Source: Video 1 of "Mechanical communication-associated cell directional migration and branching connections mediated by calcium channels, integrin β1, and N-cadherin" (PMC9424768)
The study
The authors culture primary airway smooth muscle (ASM) cells from Sprague-Dawley rats and use time-lapse imaging and cell tracking to study how cells may sense each other mechanically at a distance through the material beneath them. Elsewhere they test inhibitors and siRNAs; none is indicated for this movie.

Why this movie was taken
It is part of the basic description of the culture model. Left panel ("ASM-Glass"): cells on glass. Right panel ("ASM--Matrigel"): cells seeded on top of a Matrigel hydrogel containing 0.5 mg/ml type I collagen, held in a PDMS mold. Images are transmitted light, without a fluorescent marker; the methods give a ×20 objective for most hydrogel imaging. Coloured dots and lines are tracks of individual cells, made by manual tracking in ImageJ; the colours only tell tracks apart. Frames are 0.5 h apart; the clock, printed in the left panel, runs from 0.0 to 14.5 h (the text describes 18 h of imaging). No scale bar is visible.

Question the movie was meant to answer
How do the movements, shapes and arrangement of ASM cells over time compare between glass and the hydrogel?

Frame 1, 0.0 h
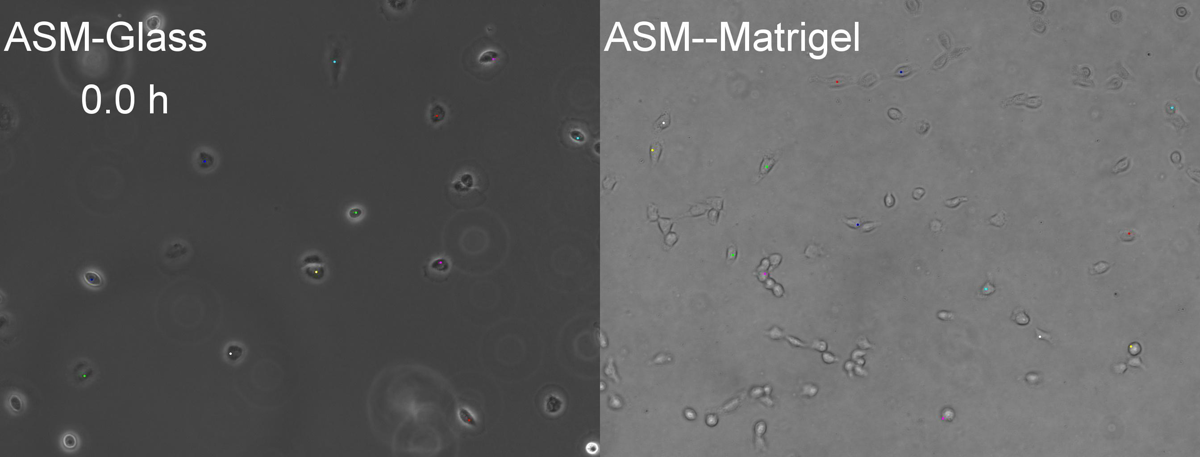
Airway smooth muscle cells are contractile, migratory cells that normally wrap the airways in bundles. They grip matrix through integrins, extend actin-driven protrusions and pull with actomyosin. Glass is too rigid to deform under that pull, so one cell's traction barely reaches a neighbour through it. Matrigel with collagen I is soft, and in other fibrous matrices contracting cells pass stress to cells many tens of micrometres away (PMC5331102). The comparison asks whether the substrate changes how the cells move, elongate and arrange themselves; transmitted light shows the cells and small specks in the gel, whose movement could report gel deformation, but not fibres or force itself.

The cells appear to be early in attachment. On glass they are mostly separate, at different stages of spreading: some remain compact and bright-edged, while in the close-up several have pushed a thin lamella out around a thick cell body, on one side or all around. One cell is already elongated, and a few sit in pairs.

On the gel, some cells are round, but many are already teardrop or spindle-shaped with short processes. Most are scattered, though several form small clusters and short chains. These contacts may simply come from seeding, and the gel field holds more cells, so later networking must be judged against this head start.

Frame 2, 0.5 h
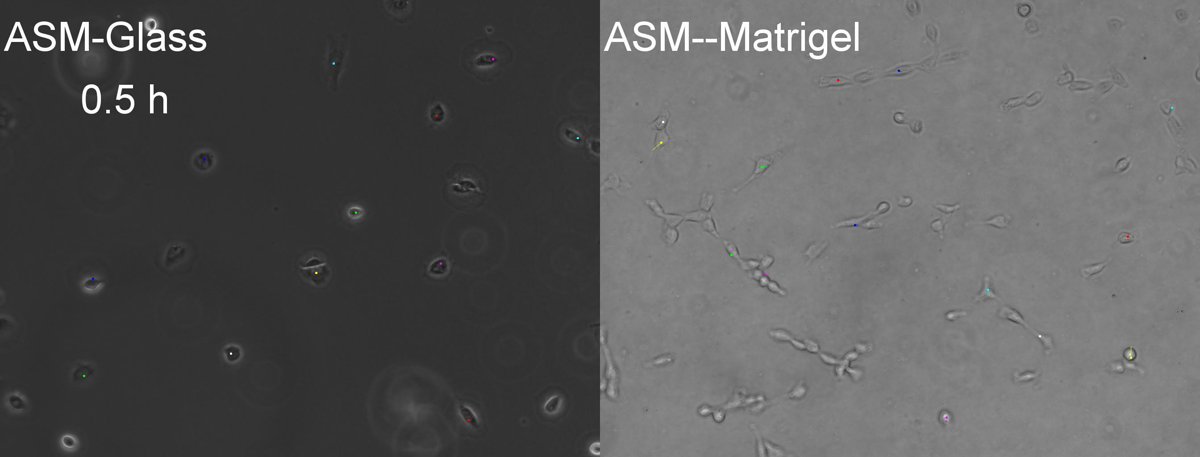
On the gel, the smooth muscle cells are polarizing and joining end to end within half an hour, mostly by stretching across short gaps rather than travelling far. An isolated, rounded tracked cell between two left-hand clusters has become a spindle, and together with neighbours' extensions it now bridges them. Two tracked cells near the top have joined into a line, and a round cell in the centre-right has put out pointed processes, some directed toward nearby cells. A few cells remain round and alone.

On glass, cells mainly spread where they sit. Two touching pairs have widened a thin lamella around their bodies, while a nearby single cell seems to have drawn its lamella back; another stays compact. No new chains form.

Actin protrusion and actomyosin pull probably drive both behaviours. Strain carried through the gel could guide the bridging, but diffusible cues or chance contact in this denser field could too.

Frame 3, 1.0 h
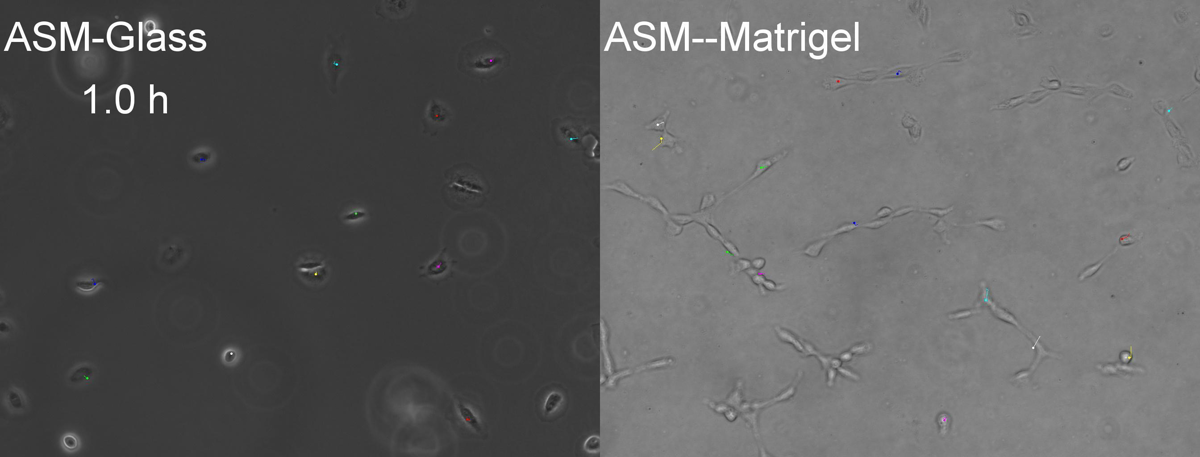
On the gel, the smooth muscle cells are linking small groups into longer, branched chains, still mainly by elongating across gaps. In the centre, the earlier separate cells and pairs now form one nearly continuous line, yet its tracked cell has barely moved. A tracked cell above the left-hand network has kept its place while a long process behind it now reaches that network, and two groups at upper right have merged. The lower-left cluster has drawn into a compact hub with arms toward neighbours. These straight links and the hub suggest the cells are under tension, probably from actomyosin pulling on neighbours and matrix. Repeated joining of nearby cells fits guidance through the gel, but short gaps and high density leave chance contact possible.

On glass, cells also polarize, but individually: one round cell becomes a spindle and another extends pointed processes, while a third stays round. Elongation alone therefore does not produce chains here.

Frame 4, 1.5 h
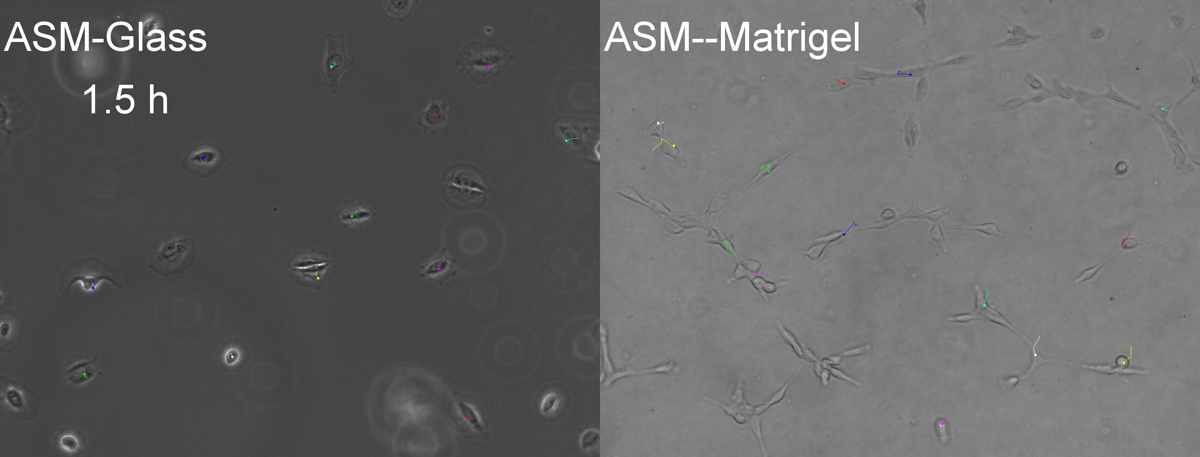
On the gel, the smooth muscle cells are now remodelling their network as well as extending it. The middle chain stays connected, but its tracked cell has shifted back toward the end neighbour, so the two bodies lie closer together and a thin process spans the stretch behind. At the right, a compact tracked cell keeps its thin, straight link to the spindle below while pushing a ruffled process out on the opposite side, so it pulls on one neighbour and probes away from it at once. At lower right, a spindle and the nearest branched group have extended toward each other until a thin process seems to join them. This mix fits cells probing and pulling through actomyosin, though the cells alone do not report the force.

On glass, spreading continues in place. One touching pair widens its lamella around both cells, keeping a straight shared border, and a compact tracked cell has put out a ruffled margin. Another holds several pointed processes with concave edges between them, probably adhesion sites under tension. Each cell or pair pulls against rigid glass, and no new connections appear.

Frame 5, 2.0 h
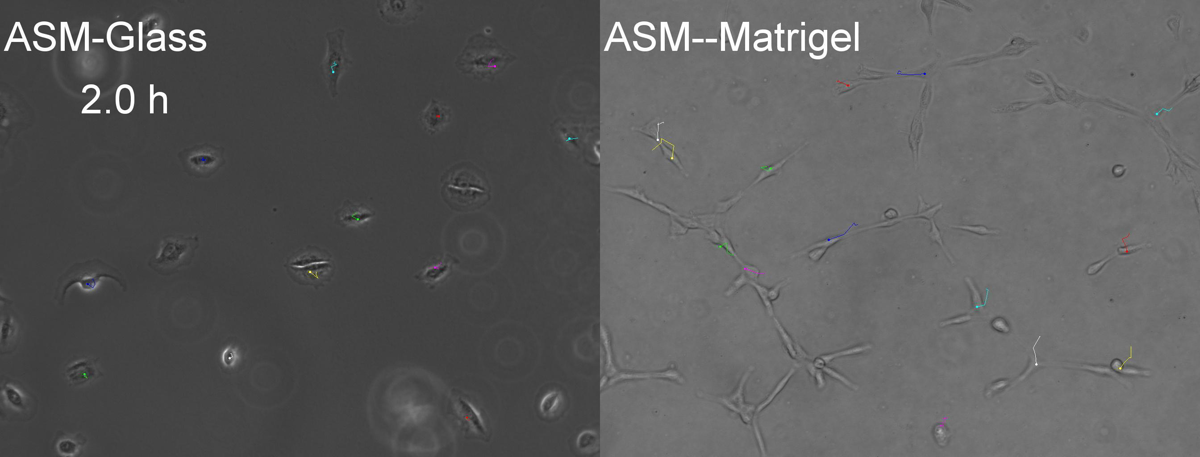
The smooth muscle cells on the gel are merging their groups into a larger network by lengthening toward one another. On the left, elongated cells now join the upper chain to the lower hub, and an arm from the lower-left group also appears to reach that hub. Near the top, a lone spindle has stretched up to the tracked chain, which now also extends to a cell on its right.

One link is lost. The cell that connected two tracked groups at lower right through a long process has pulled it in and rounded up beside its former base, either detaching and recoiling or rounding to divide; the lower group stays joined to its right-hand neighbour by a thin process. Farther right, the spindle linked to a tracked cell has shortened toward it, so the two bodies now lie close together, as expected if linked cells draw each other in.

On glass, one cell's broad lamella and concave rear margin have widened into a crescent, suggesting front-rear polarity, but its body barely travels. Its neighbours reshape their margins without connecting.

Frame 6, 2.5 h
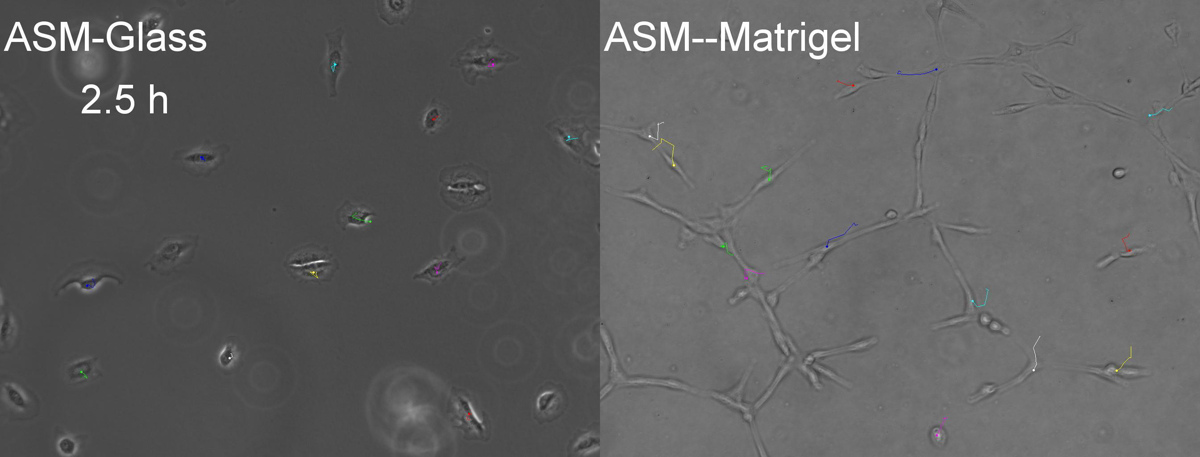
On the gel, the smooth muscle cells have connected three formerly separate groups into one branched network. The arm hanging from the upper chain has lengthened down to the central chain, while another cell extends from that chain's far end to the tracked cell below; the chain's near end also sends a process toward a cell on the left trunk. At lower left, an outstretched arm has closed the gap to the next branch. These links form mostly by cells lengthening into gaps. Their straightness fits actomyosin tension, which could also guide neighbours by straining the gel, though chemical cues remain possible. The cell that rounded up at lower right is now a pair of adjoining bodies with a small extra bleb, so it had probably rounded to divide, and its lost link looks like the cost of mitosis rather than of failed adhesion. The thin connection between the two tracked groups beyond it has become too faint to follow.

On glass, a tracked cell has become more polarized, with a forked lamella at one end and a tapered other end, but its body stays put. A nearby track jumps to its cell's edge while the body hardly shifts, so that step overstates migration. The close-up pair keeps its shared border, and no network appears.

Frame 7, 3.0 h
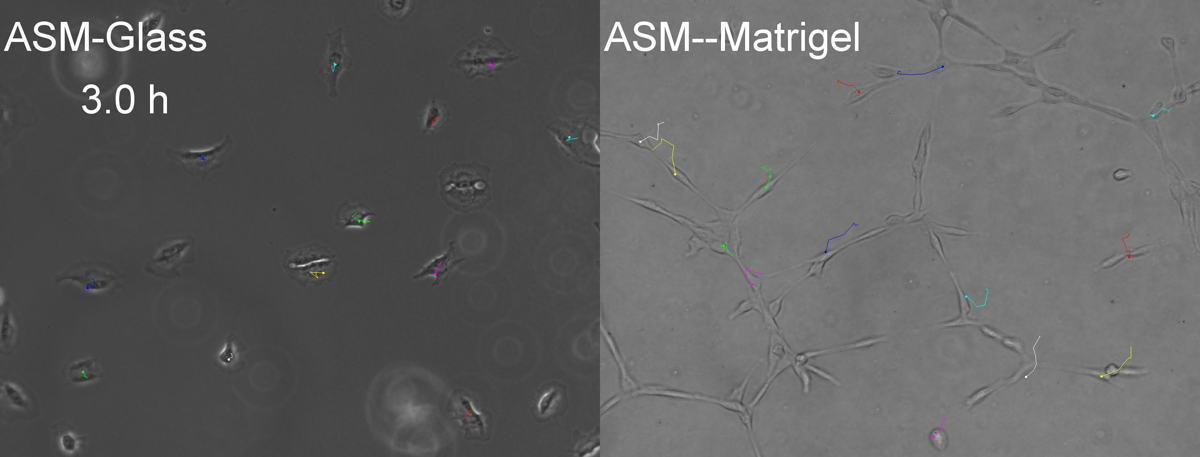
The smooth muscle cells on the gel are exchanging links: one connection in the network has failed while others form. The arm that joined the upper and central chains at 2.5 h has let go at its top and ends short of the upper chain, probably because tension outgrew a weak contact. Meanwhile, the paired bodies below the central chain have elongated into spindles within half an hour, as daughters re-spreading after division would, and they now bridge it to the tracked cell at lower right; division has supplied the cells that restore the link. The upper groups have converged into a closed loop with one continuous strand leading right. The lower-left hub's outstretched arm now points at a process from the central branch, with the gap narrowed, though contact is unclear. Opposed growth fits mechanical guidance, but chemical cues could produce it too.

On glass, polarity proves short-lived. The crescent cell has lost one side of its concave rear and spread a lamella there, while its body moves little; its track point sits off the body. The compact cell nearby has put out a thin lamella. Neither reaches a neighbour.

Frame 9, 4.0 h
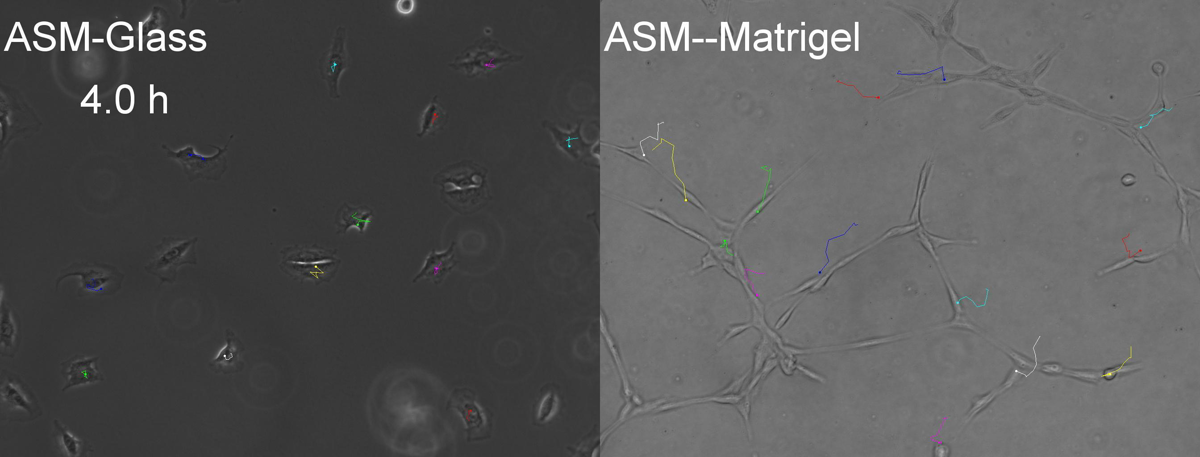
On the gel, the smooth muscle cells are closing their network into a mesh and tightening it. The hub's outstretched arm and the opposing process from the central branch, separated at 3.0 h, came close by 3.5 h and now form one straight strand, completing a large loop with the central chain and left trunk. At lower right, a cell slid off the bridge below the central chain, briefly rounded at the junction, then lengthened to the tracked cell beyond, restoring a connection. At a lower-left junction two spheres stood side by side at 3.5 h and have already flattened into the strands, probably daughters of a dividing member.

Several tracked bodies on the left now shift toward junctions, but not all of this is crawling: specks in open gel move too, those on the left rightward and those on the right leftward. The gel is therefore being drawn together, most simply by the cells' shared actomyosin pull, which would also straighten the strands. The upper loop has narrowed as its strands drew together. Two round cells remain isolated.

On glass, cells still only reshape: one bows into a two-horned crescent with a lamella opposite, another turns angular, and none makes new links.

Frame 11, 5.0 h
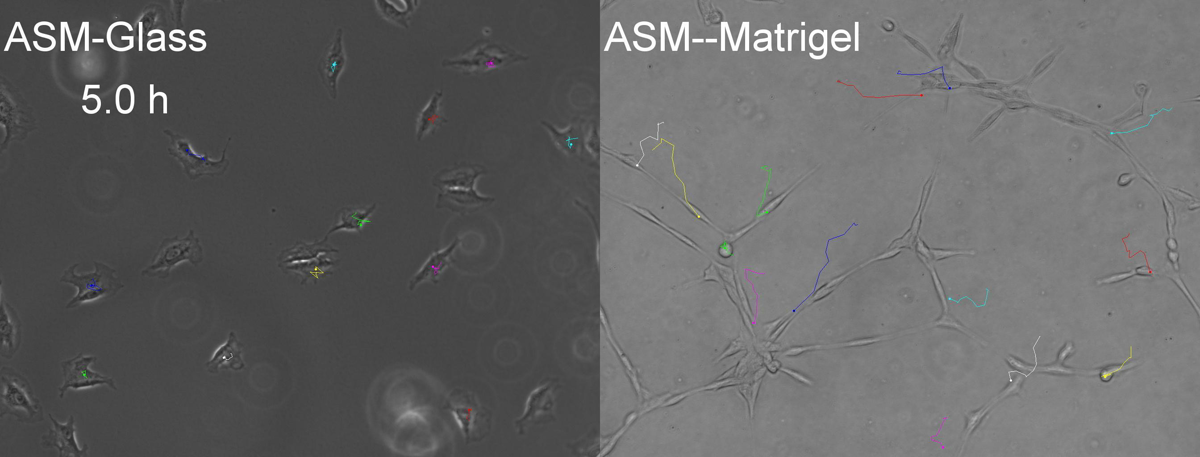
The smooth muscle cells on the gel are gathering into compact nodes as the network rearranges around them. Several tracked cells approach along existing strands, two of them toward the main left-hand hub, which becomes a dense star of short spikes. The upper group tightens similarly as its end cell is drawn in. Specks in the open gel keep converging as well, so shared contraction carries part of this movement, with crawling along strands adding the rest.

Consolidation has a cost: the bridge from the central chain to the lower-right group, still present at 4.5 h, has parted and left stubs, perhaps because tension exceeded its adhesion. At far right, a cell at the end of the hanging strand rounded up at 4.5 h, parting it from the tracked spindle it had just reached, and is now two spheres in line with the strand, very probably a division. A tracked cell at a left-hand junction has abruptly rounded while its neighbours stay linked; this could be detachment or preparation for division.

On glass, one angular cell becomes a spindle and others grow horned, concave margins, with little body travel. One extends toward a nearby pair, but contact is unclear.

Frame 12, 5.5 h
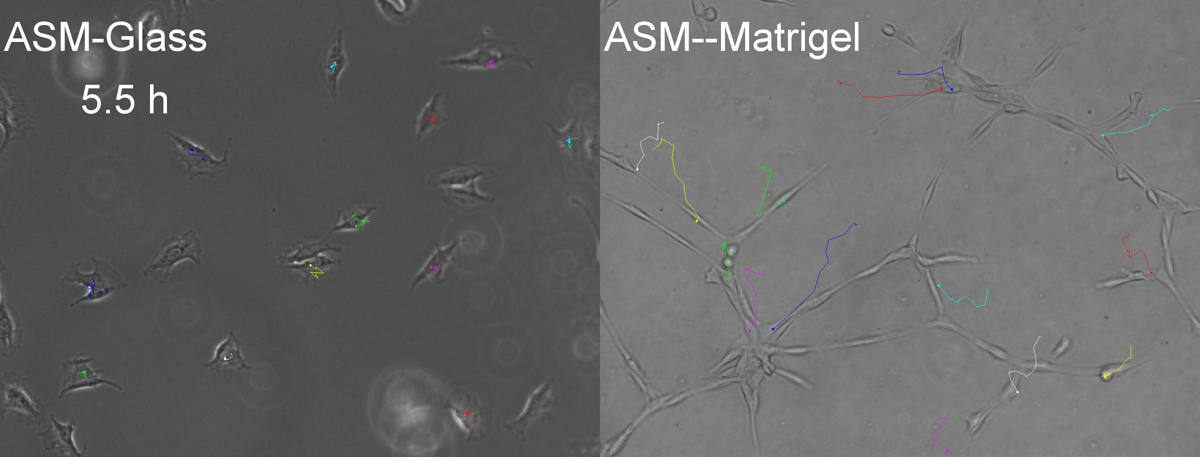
The smooth muscle cells on the gel keep consolidating while replacing a lost link. The gap left when the bridge parted at 5.0 h has closed: the stub below the central chain has lengthened to meet the lower-right group, so that failure was temporary. The tracked cell between the central chain and the left-hand hub has slid along its strand almost into the hub, and a tracked cell in the upper group has also moved inward. Travel along strands toward nodes fits contractile pulling combined with crawling.

The cell that rounded at the left-hand junction now appears as two bright bodies lined up along the strand, which favours division over detachment, although chromosomes are not visible. The adjoining strands remain in place, so the network apparently tolerates a member rounding up.

On glass, cells again reshape without travelling. The elongated tracked cell flares slightly, the touching pair keeps its border and notch, and no new chain forms.

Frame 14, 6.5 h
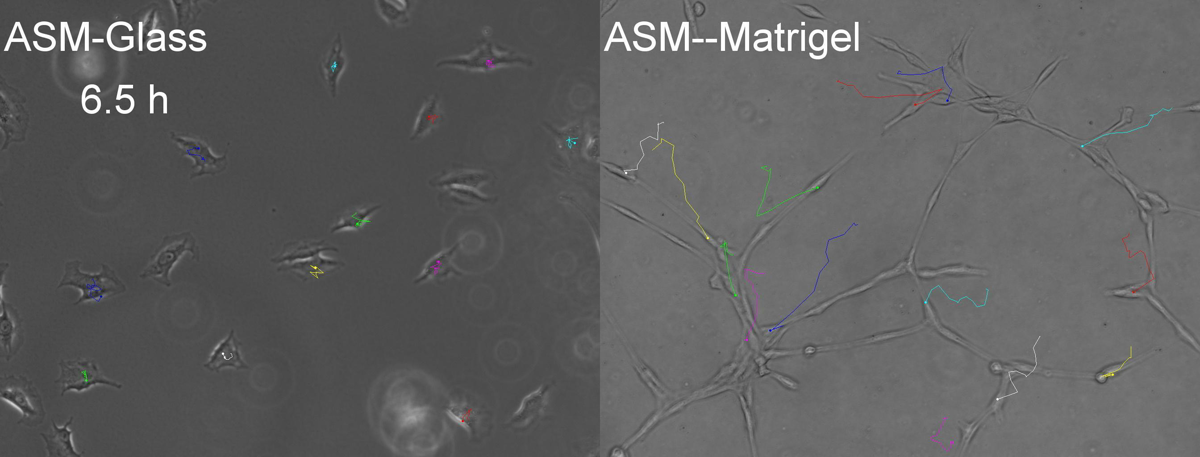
The smooth muscle cells on the gel have re-made a link lost hours ago, but at a new anchor. The central node's upper arm, which ended short of the upper chain at 5.5 h, met a spindle hanging from that chain by 6.0 h, farther along than its old attachment, and the two now form a continuous strand joining the upper and central networks. Lower down, a lone spindle beside the bridge shortened onto it and can no longer be told apart, so cells join by travel as well as stretching. A neighbouring cell slid to that junction and rounded up.

Consolidation is not one-way. A tracked cell on the left moves outward from its junction, leaving a thin strand behind, and the upper group fans out into more processes as another tracked cell backs out. Crawling can evidently oppose inward pull. The two bodies at the left-hand junction flattened into the strand within half an hour, strengthening the case for division.

On glass, one cell becomes longer and three-pointed and the close pair flattens, but bodies stay put and no chain forms.

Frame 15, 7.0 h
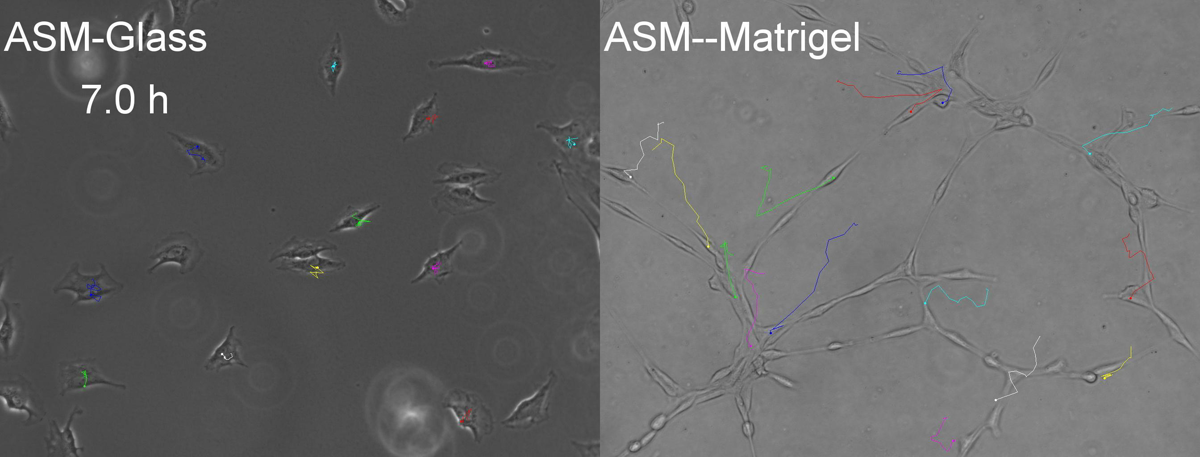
On the gel, the smooth muscle cells keep the network connected while several of its members round up to divide. In the upper group two adjoining spheres now sit at the base of the strand leading right, where only flattened cells were visible half an hour earlier, and the tracked cell beside them is rounding; oval bodies also bulge on the two lower-left arms. The cell that rounded at the junction below the central chain is no longer a distinct sphere and the strands there remain joined, so it probably re-spread; two daughters are not evident. The tracked cell leaving the left-hand junction moves farther outward on its thin strand. The upper-central link holds, and its cell body has moved away from the central node toward the upper chain, drawing the stretch behind it thinner, so cells apparently use these links as tracks.

On glass, polarity changes without networking. One cell withdraws its pointed end and spreads a fan-shaped lamella opposite a concave rear, probably shifting actin assembly to one side; another replaces a forked end with a smooth lamella, and the three-pointed cell becomes a spindle. Their bodies barely travel.

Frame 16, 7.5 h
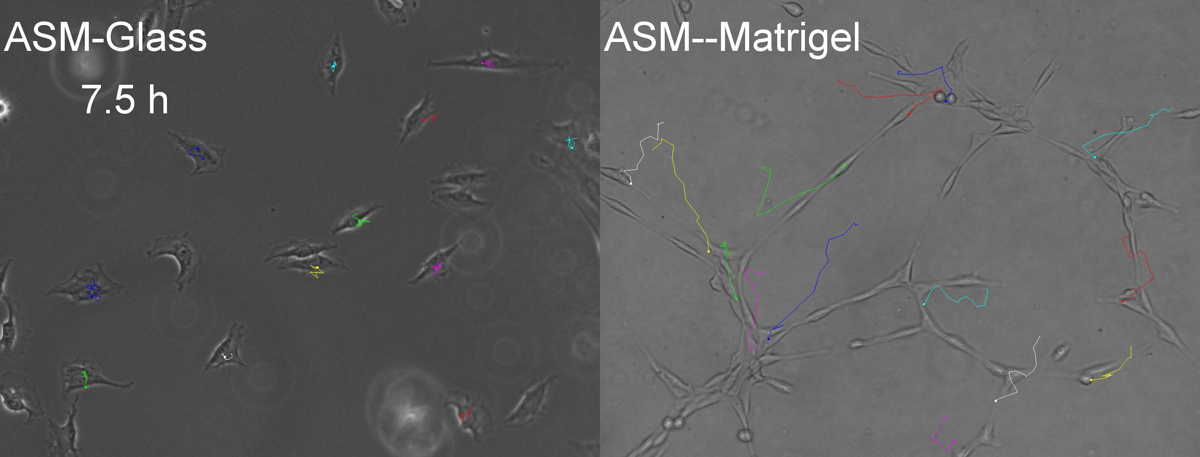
The smooth muscle cells on the gel gain one long link and lose another. The tracked cell crawling outward from the left network has met an opposing arm of the upper group, and together they form a long straight strand. Over the same half hour the hub's right-hand strand parts, leaving a stub at the hub and a cell drawn up short on the opposite side, as expected if it was under tension. The upper-central link is stretched so thin that it is barely visible, but no free ends have sprung back, and the strand leading right from the upper group stays continuous. At lower right the spindle that had lain on the bridge moves off into open gel, while a thin strand still runs beneath its former place.

Paired round bodies now sit beside the tracked cell in the upper group and at the lower-left arm, where single bulges were visible before, while the earlier upper pair has flattened. Both new pairs probably are divisions within the network.

On glass, the fan-shaped cell swings its concave rear sideways and re-forms its lamella, while the angular cell fills in its upper notch. Another cell at the edge rounds up, possibly for mitosis. No links form.

